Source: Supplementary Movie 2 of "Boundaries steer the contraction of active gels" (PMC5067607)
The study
The authors rebuild a cell-free gel from purified rabbit skeletal muscle actin filaments and myosin II motor filaments. The motors are held inactive by the drug blebbistatin. Scanning a chosen shape with blue light (488 nm) inactivates the drug and switches on myosin only there; the surrounding gel stays attached and inactive. The authors test how the shape and edges of the activated area affect what the gel does.

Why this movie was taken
It is an example of an asymmetric activated area, a filled rectangle, from the experiments comparing rectangles of different length-to-width ratio (20 stimulation cycles of 640 ms in that series). Only actin is labelled (Alexa 647N phalloidin, imaged at 633 nm, which does not activate further myosin); the red-to-yellow colours appear to show its intensity. Myosin is not visible. Single panel; frames 90 s apart (11.1 mHz), printed clock 0 to 90 min. Scale bar 200 µm. Whether frames are z-projections is not stated for this file.

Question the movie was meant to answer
How, if at all, do the length, width and actin signal of the activated rectangle and its surroundings change over time?

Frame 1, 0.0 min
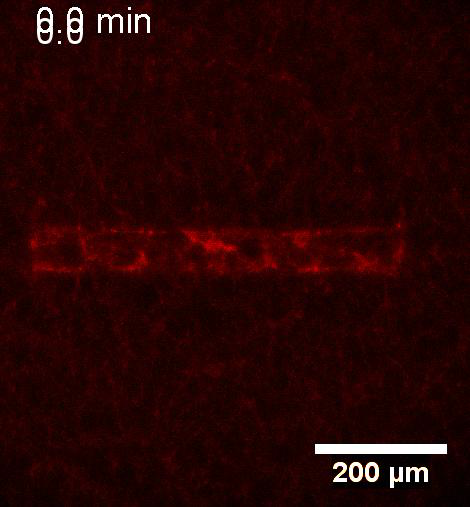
The system is a stripped-down contractile gel in which actin filaments form a mesh that bipolar myosin II filaments both pull on and link together. With ATP, myosin heads walk along actin toward barbed ends; in disordered networks, other work shows that filament buckling and sliding turn this into net contraction. Blebbistatin holds myosin in a weakly bound, low-force state, and blue light destroys its inhibition, so only the scanned rectangle should generate stress. That rectangle has no free boundary, because its rim is continuous with passive gel that can resist or be dragged along. The experiment asks whether a long, thin active zone shortens equally along both axes or favours one.

The active zone now spans about 560 by 70 µm, roughly eight times longer than wide, and its actin is already reorganised at clock zero. Actin is concentrated along much of the perimeter, including both short ends, and in irregular clumps inside, separated by depleted pockets, while the surrounding gel remains a faint, fairly even mesh. This probably means that myosin began pulling during or just after the light scan, gathering actin locally before the outline as a whole has visibly shrunk. Myosin itself is unlabelled, so its activity is inferred from actin.

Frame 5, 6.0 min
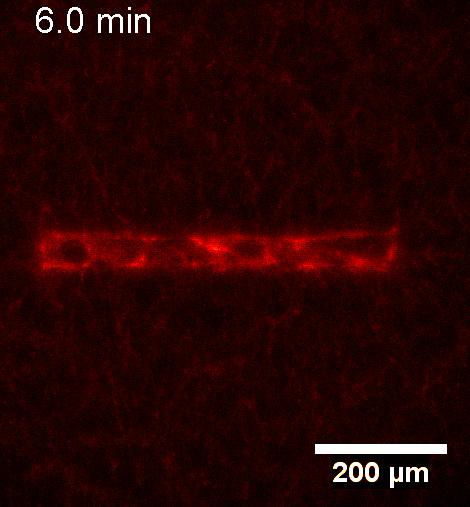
The active gel is now contracting as one connected body, and proportionally more across its width than along its length. Its ends have drawn in by roughly 20 µm in total, about 4% of the length, while the width has fallen by about 13 µm, or nearly 20%. The change builds gradually over the 6 min, consistent with sustained myosin pulling against network drag and elasticity.

One long edge bows inward while its corners lag, trailing short actin spikes that run into the passive gel and were already faintly present at clock zero. This suggests that the rim is still attached and that the surrounding mesh resists there.

Actin signal rises through most of the rectangle. The same clumps stay recognisable as they brighten and the gaps between them partly fill, so existing filaments are probably being compacted. The pocket near one end becomes rounder, as if the actin around it were under tension. The passive gel does not stay put: mesh 70–100 µm beyond either long edge moves inward by about 5–7 µm, almost as far as the edges themselves, and the motion fades to 1–2 µm beyond about 200 µm. Inactive gel is therefore dragged along from the start.

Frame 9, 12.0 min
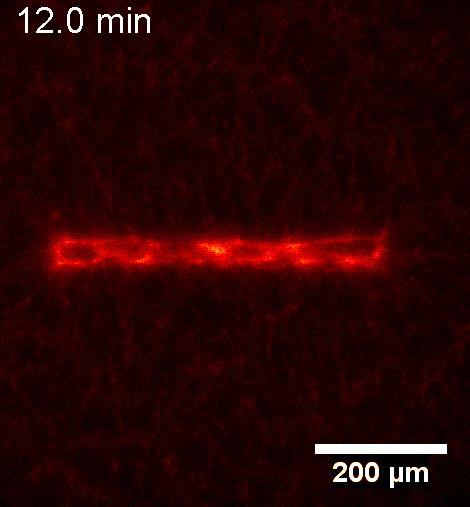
The active gel keeps contracting, and faster than before along its length. The rectangle shortens by about 42 µm (8%), at roughly 7 µm/min, while narrowing from roughly 56 to 42 µm (about 25%), so strain across the width still dominates, although each end travels farther than each long edge. The movement is progressive, suggesting myosin still outpulls the resisting passive mesh.

Each end moves in by about 21 µm, while the central actin clump shifts by only a few micrometres, because opposing pulls nearly cancel in the middle. Clumps between them move by intermediate amounts, so the whole strip is shortening, perhaps a little more in its outer quarters than in its central half.

The end pocket flattens into an oval along the strip, so its earlier rounding was transient; it is now being squeezed across the width. Actin signal rises further, most in the existing central clump, as expected if filaments are packing more densely. Corner spikes persist and move with the corners, so attachment holds.

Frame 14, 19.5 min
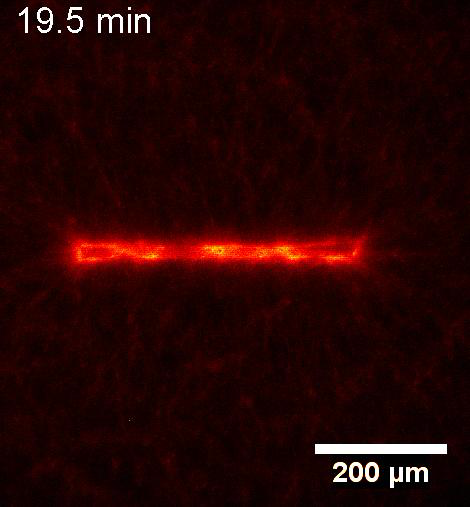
The active gel now contracts faster along its length: it shortens from about 505 to 435 µm (14%) at about 9 µm/min, up from roughly 7 µm/min, and moves steadily throughout. It also narrows from about 42 to 30 µm (nearly 30%), so width strain still leads. The acceleration could mean that compaction brings more motors and filaments into contact, or that the passive mesh is yielding at the ends; actin alone cannot separate these.

Inward movement grows with distance from the middle: the central clump hardly shifts, the flanking clumps move by about 10–15 µm and the ends by 31–34 µm. This is close to uniform shortening, with the outer quarters again compacting slightly more than the central half, possibly because they pull against gel that gives way.

Clumps brighten and the end pockets shrink to slits as existing actin packs into less area. Corner spikes persist, and faint strands fan out from the ends, suggesting that the attached mesh is being stretched there. The signal in the passive gel also builds up within about 25 µm of the rim while the far mesh dims, so inactive gel is probably being pulled up against the strip, although out-of-focus light from the brighter strip may add to it.

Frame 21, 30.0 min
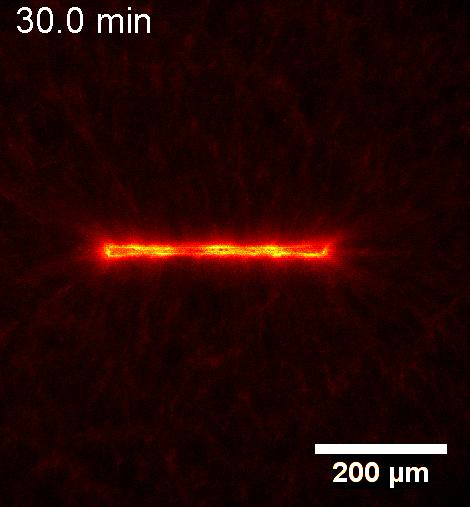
The active gel keeps contracting at a steady pace, and length strain is now catching up with width strain. The strip shortens from about 435 to 345 µm (21%) at nearly 9 µm/min, so the earlier acceleration has levelled off. It narrows from roughly 30 to 22 µm (between 25 and 30%, less certain because its rim is blurred), so its length-to-width ratio still creeps up, to about 16; by the last few minutes the two axes lose similar fractions. Probably the thin axis is stiffening as its filaments crowd together, while the long axis still has room to compact.

Each end travels about 45 µm inward, the flanking clumps about 15–20 µm and the centre only slightly. The outer quarters shorten by about 25% and the central half by about 18%, so compaction is strongest toward the ends. Clumps brighten and begin to merge, and the end slits narrow further as existing actin packs more densely.

Strands now fan out more clearly from both ends and point toward them, and one beyond a long edge shifts inward with the nearby end. Gel some 150 µm beyond either long edge also moves in by about 6 µm. Attached passive mesh is therefore being dragged and probably aligned by tension.

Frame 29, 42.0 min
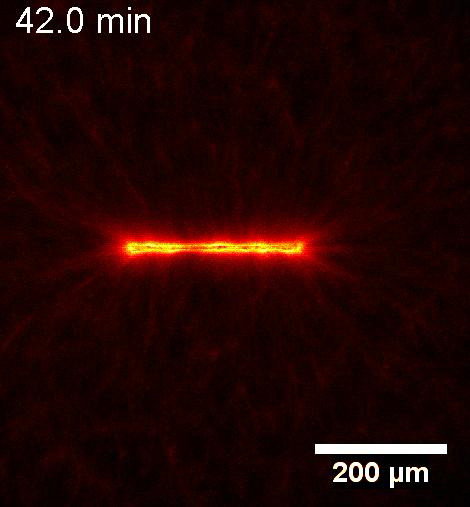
The active gel is still contracting, but the strip's length is now clearly shrinking faster than its width. It shortens from about 345 to 272 µm (21%) at a fairly steady 6 µm/min, down from nearly 9. Its width changes little, from roughly 22 to 20 µm, so the length-to-width ratio falls to around 14. The narrow waist is thinner still, so blur alone does not set this limit, which supports the idea that the thin axis stiffens first. The slower shortening probably reflects denser actin, a stretched mesh pulling back, or both; fading motor activity cannot be excluded.

The ends travel about 34 and 40 µm while the central clump hardly moves; the whole field drifts slightly in the same sense as the faster end, and allowing for that the two halves shorten about equally. The end slit nearly closes and the clumps brighten as existing actin packs together.

Strands fan out more strongly from the ends, and a faint patch about 150 µm beyond one long edge approaches the strip by about 8 µm once field drift is allowed for, as does gel beyond the other long edge. Tension therefore probably reaches deep into the passive mesh on both sides.

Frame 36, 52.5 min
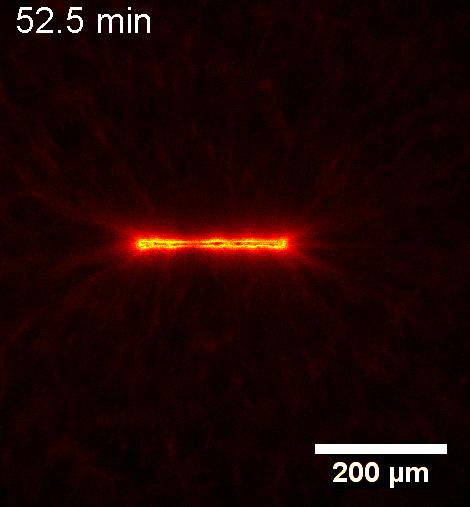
The active gel is still contracting, but more slowly: the strip shortens from about 272 to 231 µm (15%) at roughly 4 µm/min, down from 6. The fractional rate also falls, from about 2% to 1.5% per minute, so the slowing is not just because less strip is left to shorten. Crowded actin and tension in the stretched mesh could both be opposing myosin, or motor activity could be fading; the frames do not separate these.

The ends draw in by about 15 and 23 µm, a difference explained by a drift of the whole field, so the two halves shorten equally. Width no longer falls measurably and stays near 20 µm, so the length-to-width ratio drops to about 12. A thin central seam persists, most clearly at the narrow waist, so packing is not uniform.

Actin signal in the strip dips by about 5%, but the far mesh dims even more, so a field-wide imaging change such as bleaching or focus probably masks any further compaction.

Strands at the ends remain attached and are more sharply aligned. Gel about 150 µm beyond each long edge closes on the strip by about 6 µm, much the same on both sides, so the pull on the passive mesh is balanced and the strip's own sideways shift is mostly drift.

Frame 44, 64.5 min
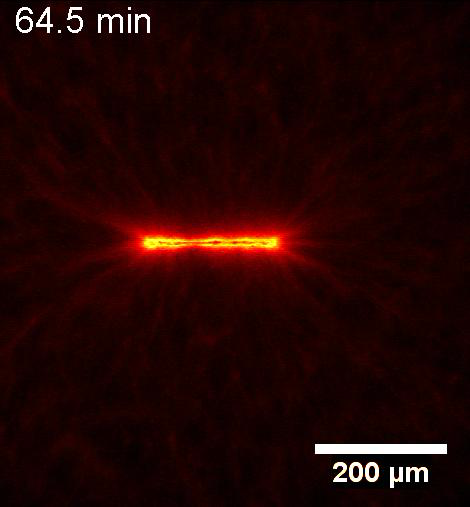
The active gel is still contracting along its length, but myosin is gaining ground at only about half its earlier pace. The strip shortens from about 231 to 208 µm (10%), fairly steadily at 2 µm/min, and its fractional rate falls from about 1.5% to 0.9% per minute. Its ends advance by only about 10 and 14 µm, while its width stays near 20 µm, so the length-to-width ratio drops to around 10. The system is probably approaching a balance between motor stress and the resistance of crowded actin plus stretched mesh, although fading motor activity remains possible.

The waist and central seam persist, so compaction has not homogenised the actin. Signal inside the strip rises little beyond frame-to-frame variation.

Actin just outside the rim becomes somewhat brighter, but so does the far mesh, by an even larger fraction, so this is mainly a field-wide change, perhaps of imaging, and not evidence of new actin gathering at the rim. Passive gel is nevertheless still drawn in from both sides, and strands stand out slightly more clearly from the ends. No detachment is visible, so slowing need not mean that the connection has been lost.

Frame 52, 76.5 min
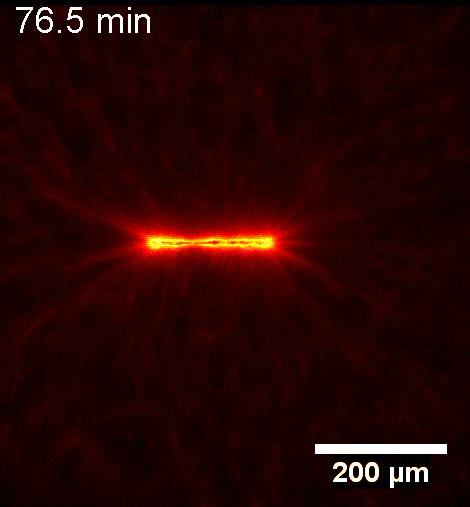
The active gel is settling toward a stall, as myosin still shortens it but at about half the previous pace. The strip goes from about 208 to 195 µm (6%) at roughly 1 µm/min, and its fractional rate drops from about 0.9% to 0.5% per minute. The ends advance by a similar 6–7 µm each, while width stays near 20 µm, so the aspect ratio drifts to just under 10.

Shortening speed has roughly halved over each of the last two 12-min intervals, as expected if motor stress is approaching balance with crowded actin and stretched mesh. Falling ATP or blebbistatin diffusing back in could produce the same decay. The strip does not spring back, so motors, or crosslinks within the compacted actin, must still hold against any pull from outside.

The waist and seam persist, and actin inside brightens little, while the passive mesh brightens across the whole field. Strands remain attached at the ends and gel on both sides keeps creeping inward, so the passive gel probably stays under tension.

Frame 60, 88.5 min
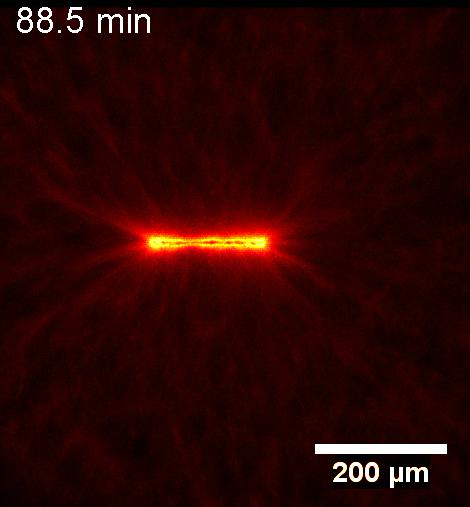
The active gel has not stalled: myosin still shortens it at close to the previous pace, from about 195 to 184 µm (5–6%) at roughly 0.9 µm/min. Because the rate no longer halves, my earlier expectation of an imminent stall was too strong. Slow creep, with crosslinks rearranging under sustained motor stress, could explain this persistence.

One end moves inward by about 10 µm and the other by only 1–2 µm, but the central clump also shifts about 4 µm toward the slower end, and distant passive gel moves the same way by about 3 µm. Most of this asymmetry is therefore drift of the whole field, and both halves still contract by similar fractions. Strands stay attached at both ends, so tension probably still reaches the passive gel.

Width remains near 20 µm, if anything slightly greater, and the waist and seam persist. Since clock zero, length has fallen by about two-thirds and width by two-thirds to three-quarters; the aspect ratio rose from 8 to about 16 at 30 min, then fell to between 8 and 12, depending on where the diffuse rim is drawn. The thin axis contracted first and stopped first, probably because its filaments crowded sooner.

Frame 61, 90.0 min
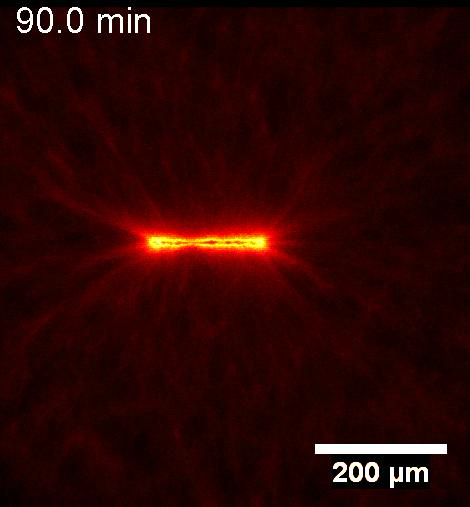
The active gel shows no resolvable change over this last 1.5 min. At the recent 0.9 µm/min it should shorten by only about 1.4 µm, and the strip does stay within 1–2 µm of its previous length. The frames therefore fit continued slow creep, but could not reveal a stall that had just begun.

The strip keeps its width of about 20 µm, its waist and its central seam, and strands still join both ends to the passive gel. With no recoil or detachment, the compacted actin must still bear any pull from that gel, through active motors, crosslinks or both.

The movie thus ends with a dense strip that is still elongated, about 8–12 times longer than wide depending on where its diffuse rim is drawn, rather than rounded. Width strain led early and length strain later, but crowding as the reason for that order remains a guess, because neither stress nor myosin was measured.

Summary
Bipolar myosin filaments pull on an actin mesh only where blue light has destroyed blebbistatin's inhibition, so a rectangle of active gel contracts while still joined to passive gel. Myosin is unlabelled, so its pulling is inferred from actin. At clock zero the rectangle spans about 560 by 70 µm, with actin already gathered along its rim and in clumps. Width strain leads at first, leaving about 435 by 30 µm at 19.5 min, and stays ahead until about 30 min. Shortening is fastest from 12 to 30 min, at about 9 µm/min, then slows. By 42 min the strip is about 272 by 20 µm, and later strain is almost all lengthwise. It shortens at only about 1 µm/min from 76.5 min and ends near 184 by 20 µm. Actin brightens as existing filaments pack together. Passive gel on all sides is dragged inward from the first minutes, out to about 150–200 µm beyond the long edges, and strands increasingly point toward the ends. No detachment or recoil is visible. Crowding, mesh tension and fading motor activity could each explain the slowing.

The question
The movie answers clearly for length and partly for the rest. The active gel loses about two-thirds of its length and two-thirds to three-quarters of its width; the aspect ratio rises from 8 to about 16 at 30 min, then falls to between 8 and 12, because narrowing stops by 30–36 min while shortening goes on. The spread in late widths comes from where the diffuse rim is drawn. Actin signal in the strip rises strongly to 42 min, then little. The display is not saturated, but the whole field dims until about 54 min and then brightens again, so late intensity is not a clean measure of compaction. The surrounding gel moves inward from the start, gathers signal close to the rim mainly before 42 min, and forms strands, plain at the ends by 42 min; its later brightening is field-wide. One rectangle cannot show how initial aspect ratio or edges control contraction.

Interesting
First, actin lines the rim at clock zero, and a thin, less intense seam runs along the final strip. The long edges may compact first and then be pressed together without mixing. Rim and seam are real differences in signal, as the display is not saturated, but the link between them is a guess. Z-stacks with photobleached marks on rim and interior would test it.

Second, narrowing nearly stops at about 20 µm while shortening continues. The thin axis may reach a packing limit first; confidence is moderate, since the narrower waist shows that blur does not set the width. Imaging labelled myosin and strip thickness, and adding fresh ATP late, would help separate crowding from motor fading.

Third, passive gel converges on the strip from both sides, by about 5–7 µm in the first 6 min at 70–100 µm from the long edges, and within the strip the outer quarters shorten somewhat more than the middle from about 20 to 40 min. Long-range displacement is clear, and sideways shifts of the strip are mostly field drift; that the mesh carries tension and gives way at the ends is a guess. Tracking embedded beads and laser-cutting strands would test this: recoil would reveal tension, and faster shortening of the freed end would show that the mesh resists.

